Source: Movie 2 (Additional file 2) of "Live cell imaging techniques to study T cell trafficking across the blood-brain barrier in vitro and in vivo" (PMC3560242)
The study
A methods paper. The authors film T cells on cultured mouse brain endothelium in a small custom flow chamber, and in spinal cord microvessels of living mice, to study how T cells interact with the blood-brain barrier.

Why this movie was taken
It is the high-magnification in vitro example. CD4+ T cells (mouse encephalitogenic Th1 line) are perfused over a monolayer of wild-type primary mouse brain microvascular endothelial cells stimulated with TNF-α. Single panel, differential interference contrast, 40x objective, no fluorescent marker. Shear is low at first (0.1 or 0.2 dyne/cm2; the paper gives both), then raised to 1.5 dyne/cm2 after about 4 min. Upper timer: time from start; lower timer: apparently time relative to the flow increase. Flow is left to right in Movie 1, whose setup is called identical. One frame every 20 s, about 14.5 min; field 215 x 162 µm; scale bar 20 µm.

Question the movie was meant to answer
How do individual T cells behave on the endothelium over time, in shape, position and relation to the monolayer, before and after the flow is increased?

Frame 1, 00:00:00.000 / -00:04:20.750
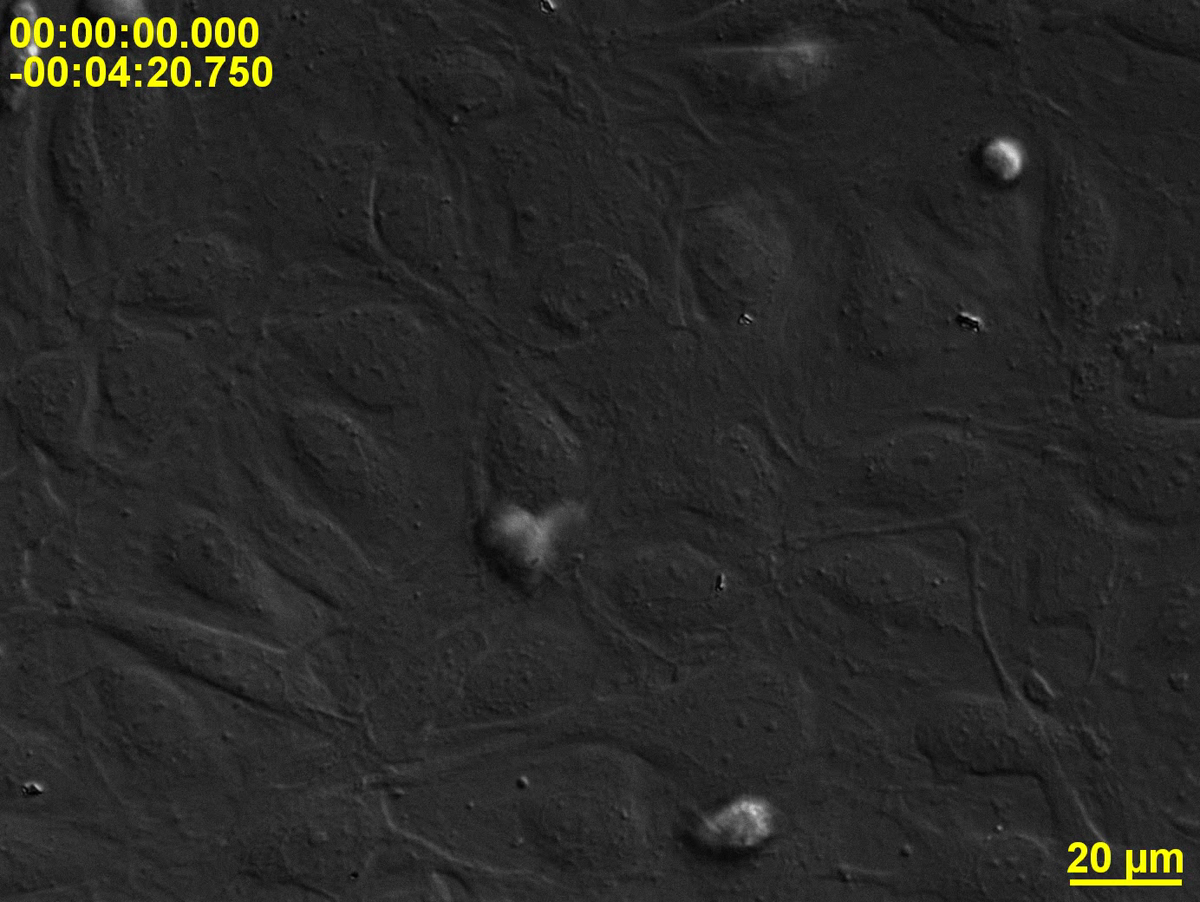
The system is a model of the blood-brain barrier's vessel wall: a monolayer of mouse brain endothelial cells over which Th1 cells are perfused. In other work, TNF-α makes such endothelium display more ICAM-1 and VCAM-1. T cells are captured from slow flow, arrest when their LFA-1 and α4β1 integrins bind these ligands, then polarize and crawl, often against the flow, before some cross the layer (PMC8121105). The later rise to 1.5 dyne/cm² will test which contacts bear load, and what the attached cells then do.

At 4 min 20 s before that rise, the endothelium looks continuous: flat, spread cells with low nuclear mounds and thin, ridge-like margins that abut or overlap, with no obvious gaps. DIC shows this relief but cannot report junction tightness or adhesion molecules.

Few T cells have accumulated yet. A compact, round cell about 7–8 µm across, at upper right, has the size of an unpolarized T cell; a larger, elongated, granular one near the lower edge is less certain. The blurred, lobed body near the centre rises above the focal plane and is probably a T cell or clump that is passing or only loosely held. One frame cannot show whether any of them is arrested, crawling or passing.

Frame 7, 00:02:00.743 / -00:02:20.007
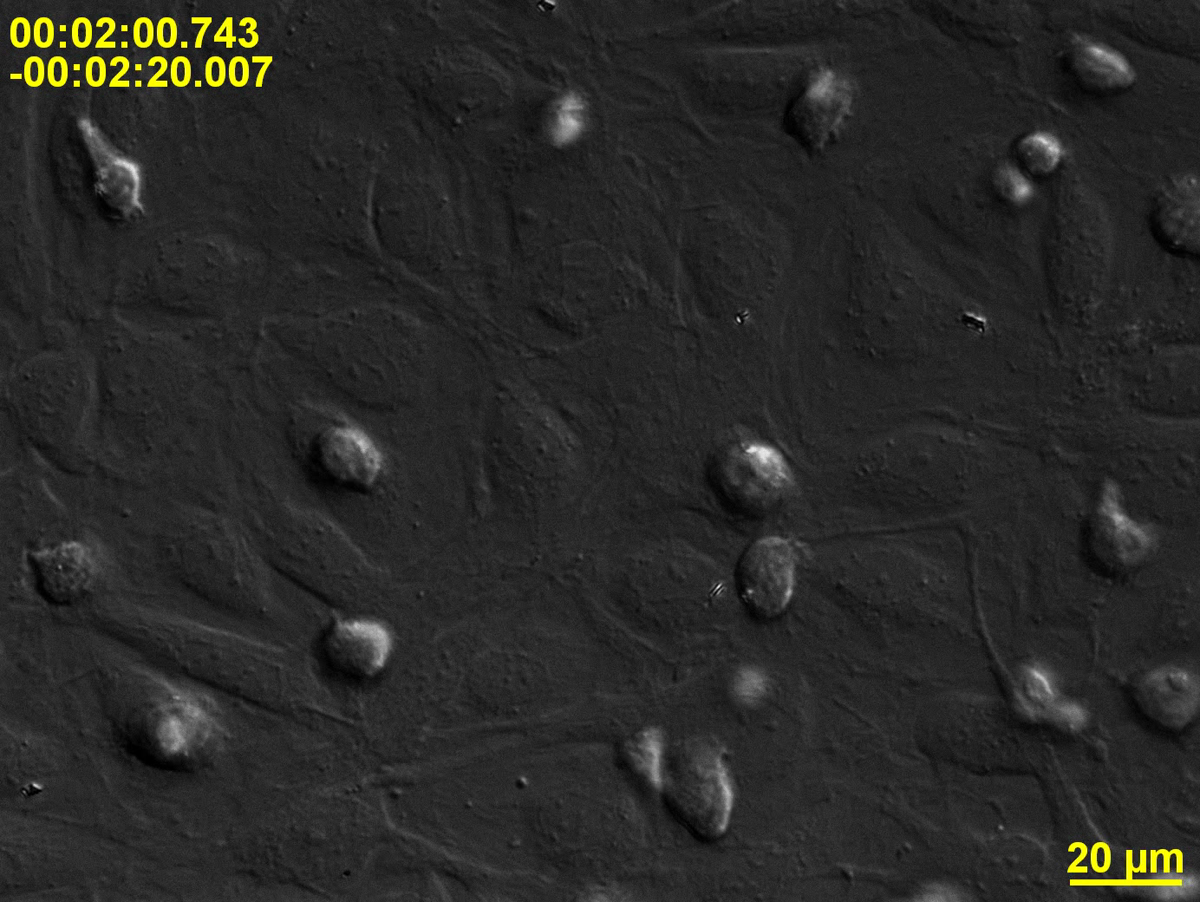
The low-shear phase is doing its job: Th1 cells are being captured by the endothelium, and about 18 now lie on a field that held only a few two minutes ago. Capture is not yet secure. A cell near the upstream edge (assuming flow from the left), briefly joined by a second, stays about 40 s and is gone within the next 20 s, so its bonds probably failed before integrins took firm hold.

Cells that hold go on to change shape. One near the centre goes from bright and irregular to a low, smooth oval within several micrometres of where it stopped, probably as LFA-1 and α4β1 bind and actin spreads the contact. The granular cell near the lower edge, now clearly a T cell, flattens, elongates and crawls about 10 µm, partly upstream. The small round cell remains unpolarized after a short shift.

The lobed central body shifts about 13 µm and changes shape within 20 s, as a loosely bound T cell would. The monolayer shows no gaps, and no crossing is evident.

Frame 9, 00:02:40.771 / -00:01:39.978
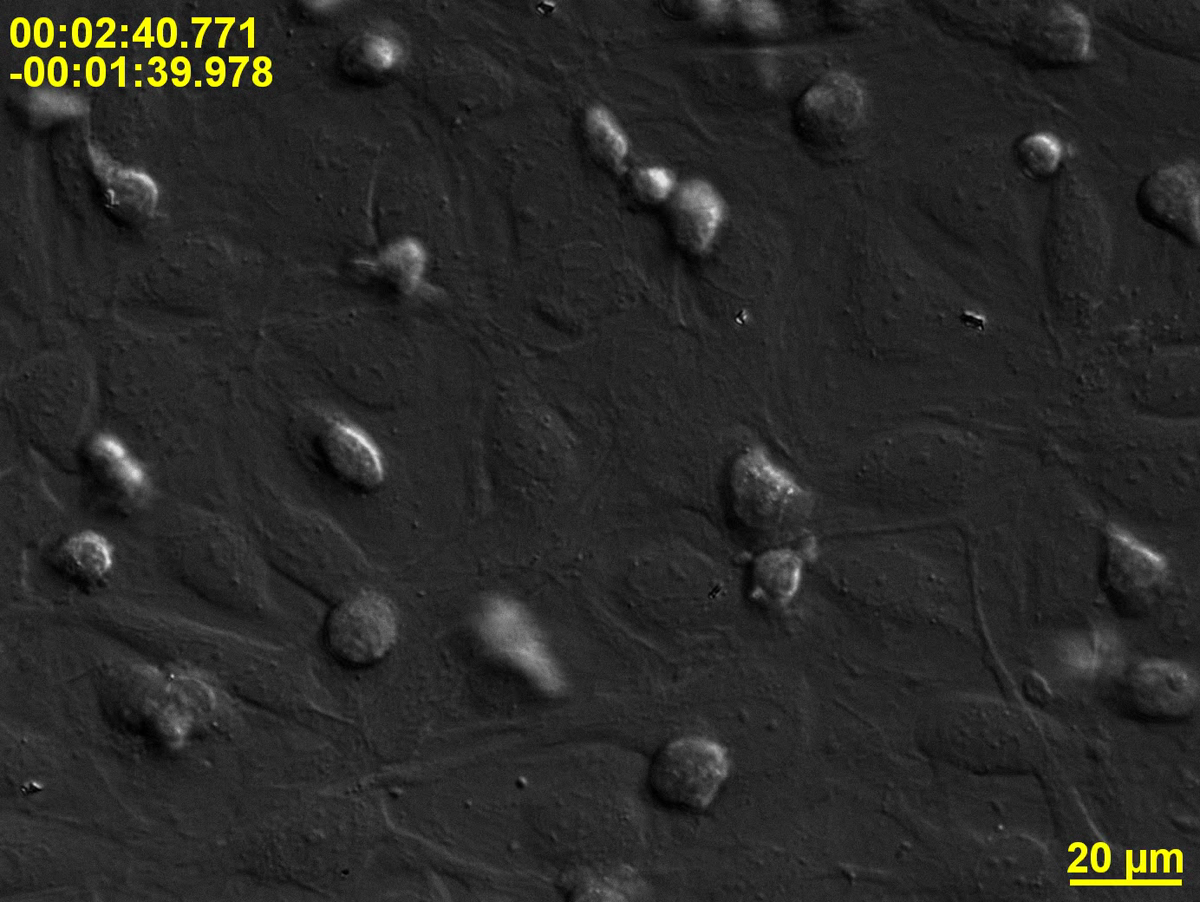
The endothelium is now sorting its captured Th1 cells: weak contacts fail within 20–40 s while firmer ones are consolidated, so accumulation reflects both arrival and loss. The companions beside the small round cell and the lower granular cell are gone within 20 s, as is the lobed cell on the lower-right endothelial ridge, while their neighbours hold. New cells keep arriving, including a chain of three near the top that was absent 20 s earlier. They may have arrived as a clump, or one arrested cell may have caught the others.

Cells that hold remodel in place, probably as integrin signalling drives actin-based spreading. The upper cell of the central pair changes from a tall dome to a low, asymmetric body with a thin fringe; others flatten into broad discs. Spreading is not one-way: the smooth oval below it contracts and puts out short processes. Most retained bodies shift only a few micrometres, so sustained crawling is not yet established. Flattening alone does not show crossing, and no gaps are visible.

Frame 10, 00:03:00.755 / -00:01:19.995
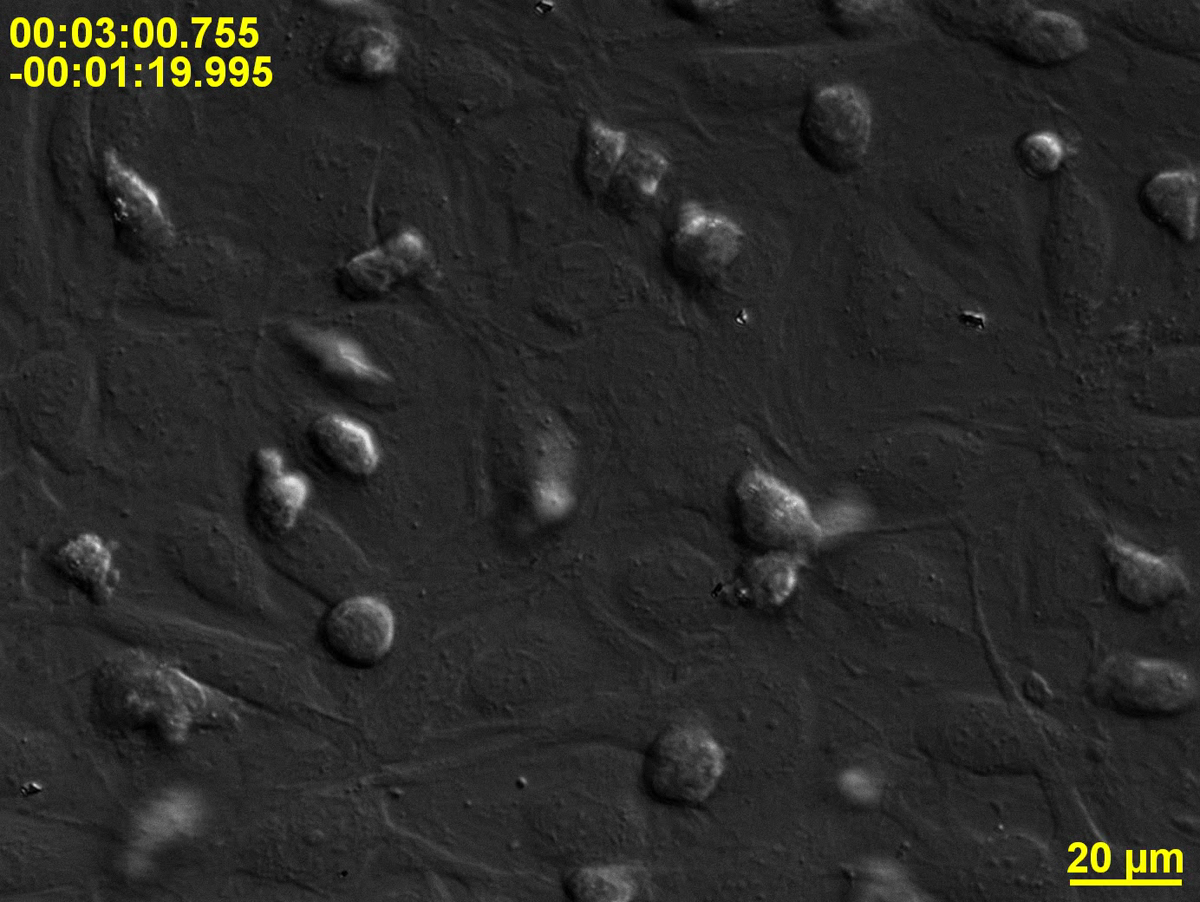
Capture and early spreading continue together, so the endothelium now carries Th1 cells at different stages of attachment. New cells appear around the smooth oval in the left half, while the blurred, elongated cell downstream of the round disc and the blurred cell near the upper-left edge are gone from their positions. The knobbed cell just below the oval could be a new arrival, or the missing cell from about 30 µm upstream that rolled or reattached; 20 s sampling cannot decide.

Several retained cells lower and extend themselves, probably as integrin engagement directs actin assembly. The chain's bright middle cell settles into a broader granular body, the upper-left cell turns from round to spindle-shaped, and one at the right edge lengthens to about 19 µm. The cell left of the chain gains a low upstream lobe, either its own lamella or a second cell alongside.

The disc and the small round cell barely move, showing that firm holding need not bring immediate crawling. No gaps or crossing are evident.

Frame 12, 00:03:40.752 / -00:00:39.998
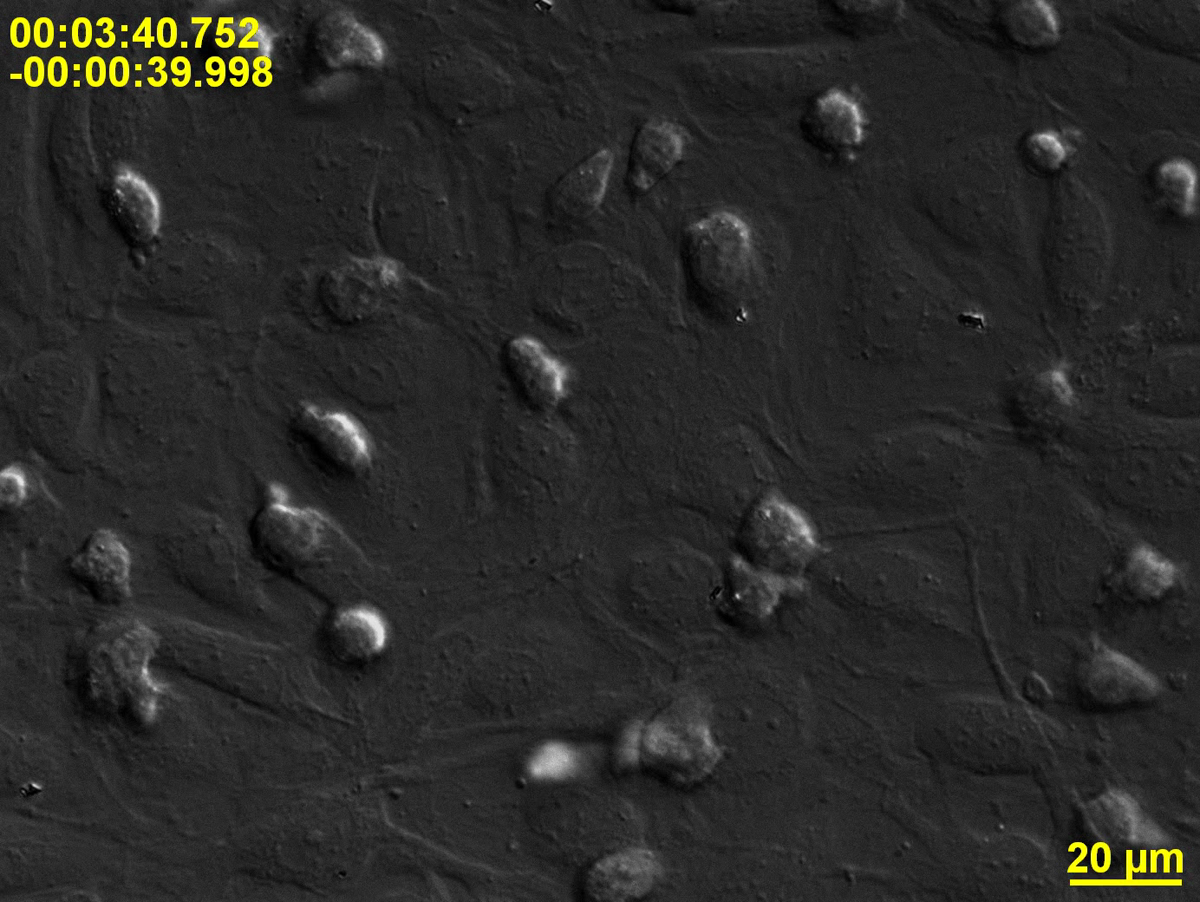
Firmly held Th1 cells are beginning to move on their own, not just flatten in place, while the endothelium keeps capturing others. The granular lower-left cell shifts about 8 µm over 40 s, mostly upstream, in two successive steps. The upper pair from the chain separates, one cell going partly upstream as a low teardrop and the other partly downstream. Such divergent movement fits actin-driven crawling on integrins, not drag, and argues against a lasting clump.

The first sign of probing appears at the right edge, downstream of the small round cell. A thin, sharply edged lobe with almost no height now lies beside that cell's raised body, where the endothelium was smooth before. It may be a protrusion slipping under the layer or a lamella on top; either way it starts under low shear.

Spreading still varies. The cell left of the chain becomes one broad, faint body, supporting the lamella reading. The knobbed cell flattens, whereas the disc and the upper round cell contract and dome, probably through actomyosin tension.

A cell caught on the right spreads within 20 s, and another appears centrally within the last 20 s. Several out-of-focus bodies disappear, so weak contacts are still being lost before the flow increase.

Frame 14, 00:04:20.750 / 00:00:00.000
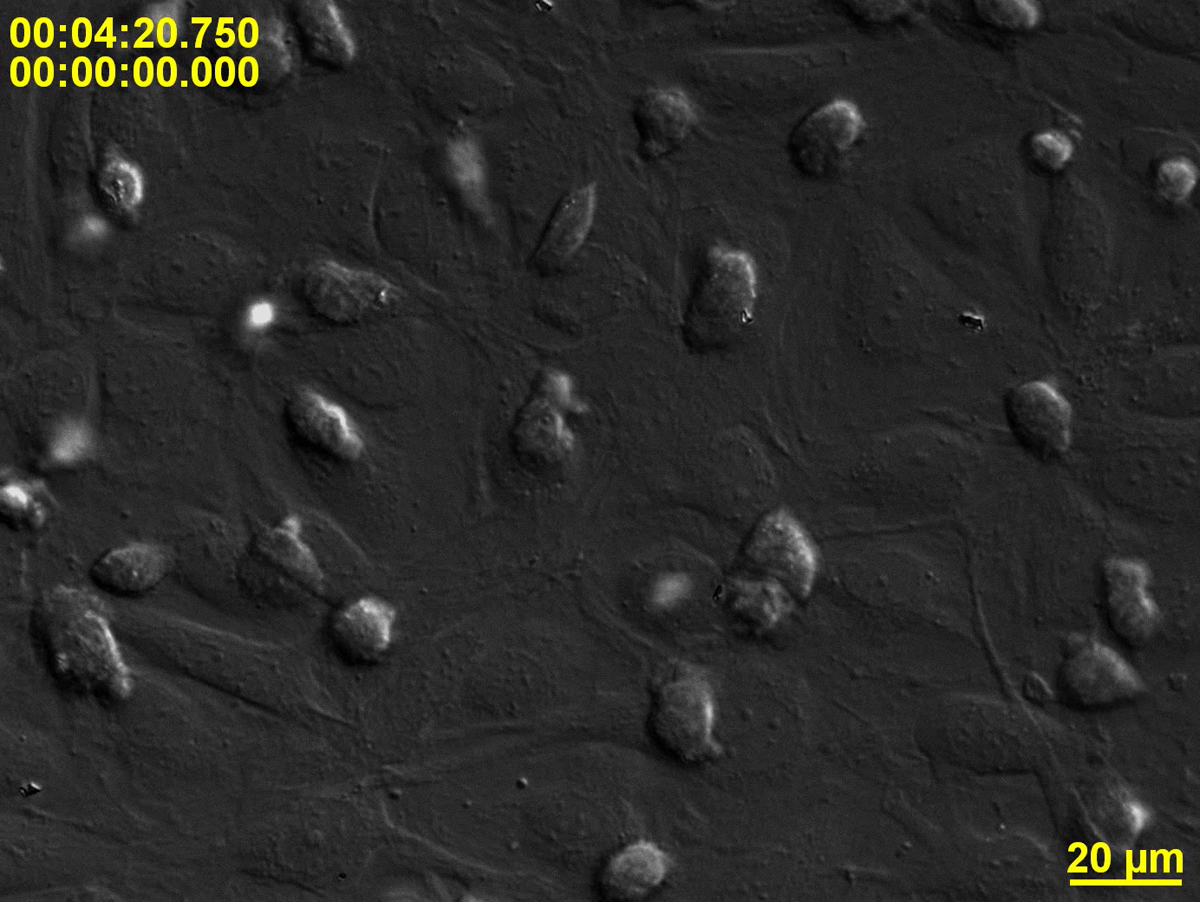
At the time-zero mark for the flow rise, the endothelium carries a largely arrested, motile set of Th1 cells. Essentially all the sharply focused cells present 40 s earlier are still here, whereas blurred bodies come and go between frames and are probably cells passing above the layer or touching it briefly. This is the baseline, so it cannot yet show resistance to higher shear.

Crawling is now more widespread and has no common direction. The lower-left granular cell advances another 7–8 µm upstream, the one above it moves about 6 µm downstream as a smooth oval, and a left-central cell goes about 8–10 µm across the flow, leaving a raised rear lobe that may be a uropod. Such paths fit actin-driven migration rather than drag.

The cell left of the former chain contracts into a defined oval with a narrow tip, favouring reversible spreading over crossing. The knobbed cell flattens further, its knob still on top; spreading or early crossing remains open. The right-edge cell's thin, sharply edged lobe keeps widening while its body stays raised, so it is the best crossing candidate so far, and it began at low shear.

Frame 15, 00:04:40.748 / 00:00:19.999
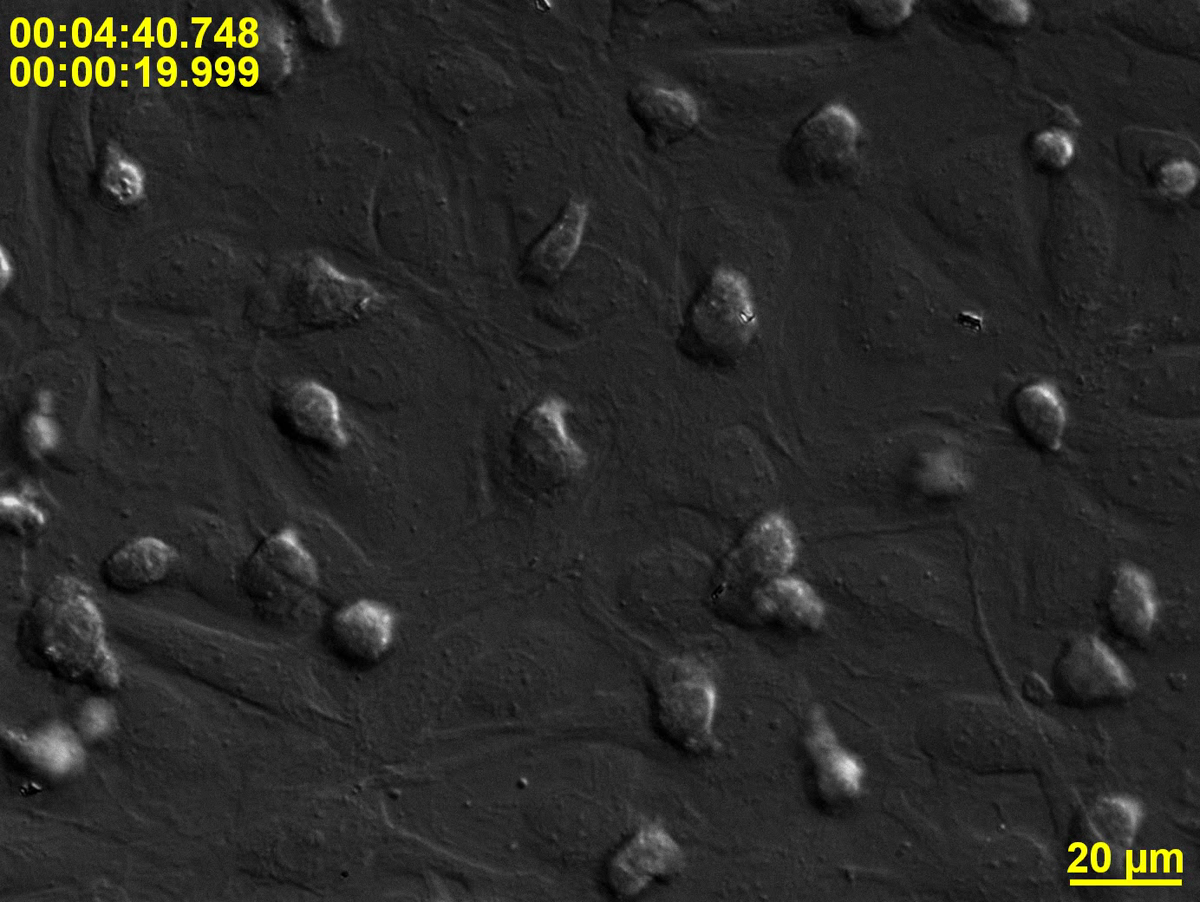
The arrested Th1 cells withstand the first 20 s after the flow-rise mark: every sharply focused cell that can be followed remains, none is dragged far, and the disc and the small round cell stay in place. Four blurred bodies vanish, but such bodies were also lost at low shear, so higher drag need not be the cause. Others appear, including a bright cell with a tapered tail, so cells are still arriving; firm capture is not yet shown.

Several cells become more compact, probably by actomyosin contraction: the lobed central cell draws in its upper lobe, and the cell upstream of it shortens. Others differ. The upper-left granular cell extends a thin apron upstream, and the lower partner of the close pair shifts about 5 µm downstream while the upper edges upstream, so this is not uniform drag.

The knobbed cell regains a thicker, rounder body, weakening the case for crossing, although a low granular area persists past a fine line, perhaps an endothelial margin.

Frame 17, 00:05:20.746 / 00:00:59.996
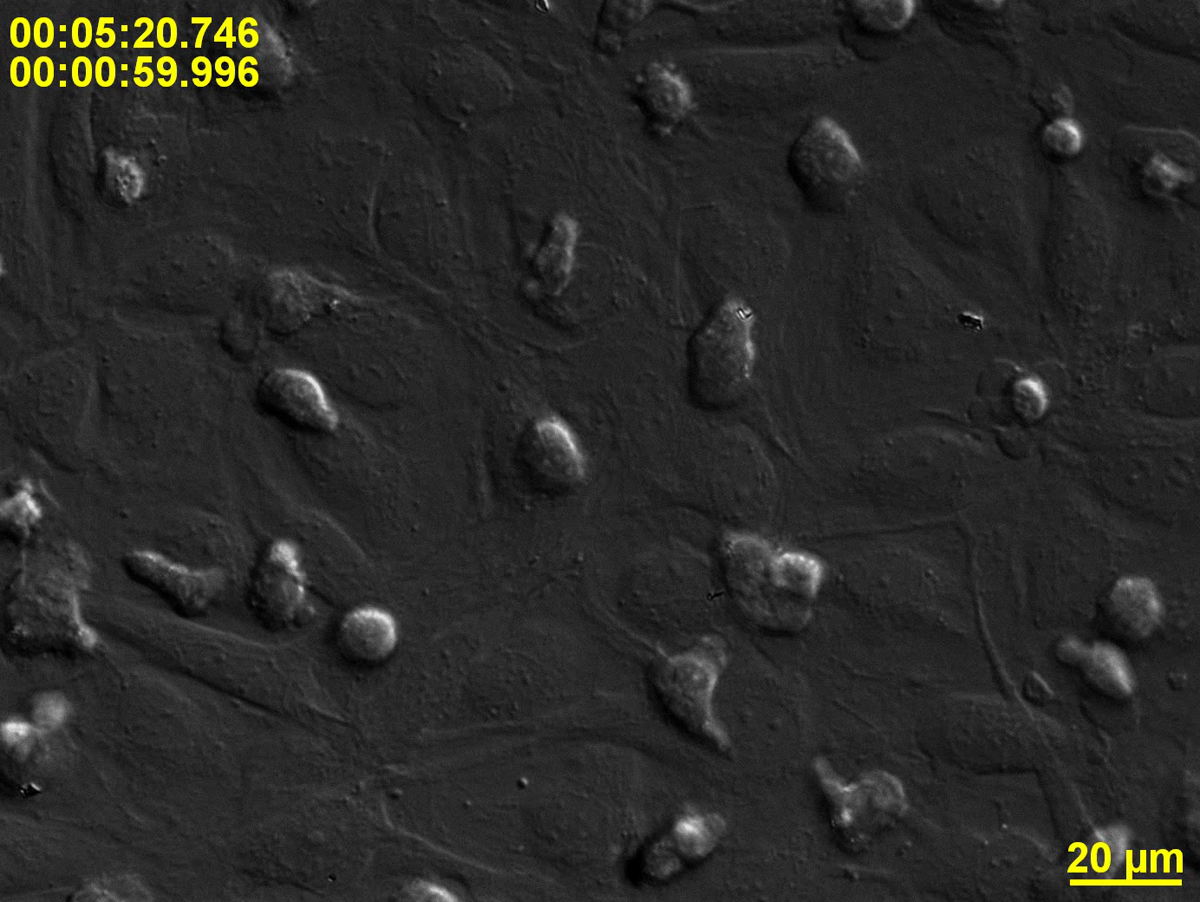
The endothelium now holds its Th1 cells through a full minute after the flow-rise mark, and the holding is active. Every focused cell that can be followed inside the field remains, while no new cell lands away from the edges, as expected if higher shear limits capture. The newcomer with the tapered tail stays and spreads into a low, lobed body, so its arrest is now firm.

Several cells polarize, probably with actin at the front and myosin drawing in the rear. The lower-left granular cell fans upstream behind a trailing knob, and the upper-left granular one creeps about 5 µm upstream. Others go downstream, or about 7 µm across the flow, while the disc rounds up in place. The blurred lower-left pair moves about 8 µm upstream in two steps, so it is attached; not all blurred bodies are passing cells.

Three cells may be starting to cross. At right, petal-like outlines appear around a raised body that begins to shrink. The right-edge cell, whose thin lobe formed before the flow rise, loses about half its bright body. The former spindle near the upper-left corner shrinks beside faint new edges. These may be lamellae or protrusions slipping beneath the endothelium; crossing is a candidate, not established.

